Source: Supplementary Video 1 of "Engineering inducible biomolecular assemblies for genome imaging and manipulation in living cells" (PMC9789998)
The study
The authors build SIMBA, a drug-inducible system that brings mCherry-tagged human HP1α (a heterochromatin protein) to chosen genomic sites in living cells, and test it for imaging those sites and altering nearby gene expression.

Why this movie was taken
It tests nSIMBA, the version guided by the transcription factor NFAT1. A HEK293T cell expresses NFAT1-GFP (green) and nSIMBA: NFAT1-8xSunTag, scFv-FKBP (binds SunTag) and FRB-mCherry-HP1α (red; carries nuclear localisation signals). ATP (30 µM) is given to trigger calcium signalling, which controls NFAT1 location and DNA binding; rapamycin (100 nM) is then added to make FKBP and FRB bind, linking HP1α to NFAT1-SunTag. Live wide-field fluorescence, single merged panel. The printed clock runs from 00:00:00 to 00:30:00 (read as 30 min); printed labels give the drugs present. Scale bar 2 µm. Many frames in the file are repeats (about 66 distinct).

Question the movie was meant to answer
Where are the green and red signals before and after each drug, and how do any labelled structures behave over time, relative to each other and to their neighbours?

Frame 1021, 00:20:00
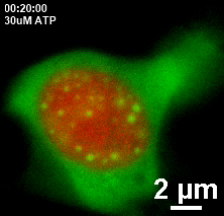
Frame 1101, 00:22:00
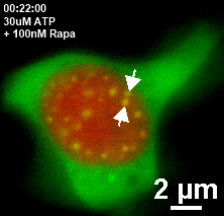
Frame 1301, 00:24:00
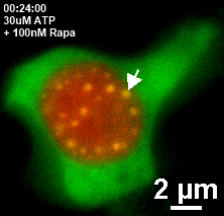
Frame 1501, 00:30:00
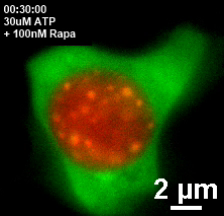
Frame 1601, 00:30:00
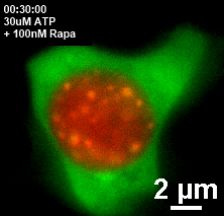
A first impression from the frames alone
After rapamycin, HP1α builds up at the sites while NFAT1-GFP leaves them and the nucleus. Frames: HP1α excess at the sites rises from about zero at 20 min to about 12% at 22 min and about 30% at 28–30 min. NFAT1-GFP falls at the sites and in the nucleoplasm while perinuclear cytoplasm brightens. If both forms of NFAT1 behaved alike, the scaffold should leave along with NFAT1-GFP. Established: the HP1α construct carries NLSs, rapamycin links it to scFv-FKBP, and NFAT1-8xSunTag itself is unlabelled. Inference: once bridged, NFAT1-SunTag may be kept in the nucleus by the NLSs and chromatin affinity of its HP1α cargo, while free NFAT1-GFP is rephosphorylated and exported. NFAT1-GFP would then under-report the NFAT1 left on DNA, and the drug-made assembly could outlast its calcium signal. A simpler alternative is that many FKBP sites per scaffold fill faster than scaffold is lost.

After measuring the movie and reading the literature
HP1α gathers while NFAT1-GFP leaves the nucleus
In the one cell filmed, rapamycin gathers HP1α onto spots in the nucleus while green NFAT1 drifts back to the cytoplasm, a drift that had begun before rapamycin and that the paper's supplement also shows without the HP1α system.

What cannot be tested comes first. One cell carries both colours, the NFAT1-SunTag scaffold is invisible, and no vehicle or washout movie exists. The idea that HP1α keeps the scaffold in the nucleus is therefore untested here.

The observation itself is confirmed in 1 of 1 cell, with 16 time points, 5 after rapamycin. HP1α excess at the strongest sites is zero at 20 min, 18% of local background at 22 min and 25-33% from 24 to 30 min; green-picked sites give 15% and 21-24%. Random positions show little. Meanwhile NFAT1-GFP falls in the nucleoplasm from 66 to 47 and at sites from an excess of 59 to 26. Whole-cell green drops 6-8%, so bleaching is a small part.

The green loss starts before rapamycin: its nuclear share peaks at 14 min and slips from 0.319 to 0.288 by 20 min, then to 0.20 by 28 min. That favours an ordinary end to the ATP response. In Supplementary Fig. 8b NFAT1-GFP without SIMBA is also largely back in the cytoplasm by 30 min, and the legend says so. Export after rephosphorylation is established. Rapamycin was simply added after the NFAT1 peak, so opposite trends are expected.

Several measurements do not fit neatly. Loss roughly doubles in rate after rapamycin, from 2.5 to 4.8% per min. Green enrichment at sites steps from 0.84 to 0.71 at drug addition and ends at 0.52, which leaves room for displacement or quenching. Cytoplasmic brightening is one uneven step, with nuclear area shrinking by 13% by 26 min, so shape or focus contributes. The NFAT1-mCherry cell of Supplementary Fig. 8c-d holds its plateau to about 28 min, longer than this cell. Brighter green sites hold more red (r 0.72-0.84), but site size alone would do that.

For retention, the best indirect evidence is Fig. 4b: about 4 of 5 nuclei keep HP1α spots at 60 min. Those cells have no NFAT1-GFP, and ATP may still be acting. dCas9 spots that survive rapamycin washout use a protein that calcium does not export.

The source paper shows the trends in Fig. 4d without comment. What remains new is a measured timing and an untested question. I put export plus filling at 0.7 as main cause and a real retention effect at about 0.22-0.25. A labelled scaffold followed through ATP washout, with and without rapamycin, would decide.

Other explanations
1. HP1α cargo holds NFAT1-SunTag in the nucleus (first reader). Needed test, scaffold label with ATP washout, cannot be run here. For: red persists as green falls (1 cell); in Fig. 4b I count HP1α spots in about 4 of 5 nuclei at 60 min, 47 min after rapamycin, later than NFAT1 alone is said to return. Against: different cells and no GFP in 4b; ATP may still act there; 1 of the 5 nuclei shows no clear spots; dCas9 spots lasting 12 h after rapamycin washout concern a non-exported protein; dCas9-SIMBA parts, including scFv-FKBP, carry NLSs, so the scaffold may be pulled inward without rapamycin (inference). About 0.25 as a real contribution; can coexist with the main explanation.
2. HP1α loading displaces NFAT1-GFP or mCherry quenches it. For: green enrichment at sites steps down at 20-22 min (20 sites: 0.84 to 0.71; 10 sites: 1.11 to 0.91) and ends lower at 30 min (0.52; 0.69). Against: no steady further fall from 22 to 28 min while red rises (0.71 to 0.70; 0.91 to 0.94). The positive red-green correlation across sites (r 0.72-0.84 at 24-30 min, 0.42 at 22) does not decide, since bigger sites hold more of both. About 0.15.
3. Rapamycin or the addition speeds export. For: rate about doubles. Against: loss was already accelerating. No vehicle control. About 0.15.
4. Focus or shape change. For: nuclear area falls 13% from 20 to 26 min and cytoplasm brightens in one uneven step. Against as whole cause: green spot half-width stays about 3.0-3.3 px; red and green change oppositely. Likely a minor contributor.
5. Bleaching. Total green falls only 6-8% against about 31% in mean nuclear green from 20 to 30 min. About 0.05 as main cause.

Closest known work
PMC9789998 (source; passages, Fig. 4, Fig. 6 and supplement opened) is nearest: same cell and same opposite trends visible in Fig. 4d; NFAT1 return without SIMBA in Supp. Fig. 8. Left as new: only the numbers, the pre-rapamycin start of the green loss, and stating that the two colours part.
PMC5128683 (passages opened): NFAT leaves after nuclear rephosphorylation via CRM1, NFAT1 much more slowly than NFAT4 (serine half-time ~35 min with calcineurin blocked and leptomycin B). Same export route; the loss here looks quicker, but cells, constructs and readouts differ, so it does not confirm the rate.
PMC7140526 (found, not opened): light control of NFAT1 translocation in HEK293.
Searches on dimeriser-caused nuclear retention and induced HP1α recruitment gave no nearer match; not exhaustive.

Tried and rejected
Tracking single sites from 16 to 30 min linked 10-14 sites, but fitted rotations jumped by up to 25 degrees between frames with residuals of 3.5-4.7 px, so identities are unreliable; the strongest sites at each time were used instead, and different sites may be compared. The nuclear-edge focus test gave no values; spot width was used. Cytoplasmic red shows no rise after rapamycin (about 0.8-1.0% of nuclear): no sign of exported scaffold dragging HP1α out, but display-clipped low values make this weak. Red-green correlation as evidence against displacement was withdrawn because site size explains it. Clipping as the cause of the red plateau is mostly rejected.

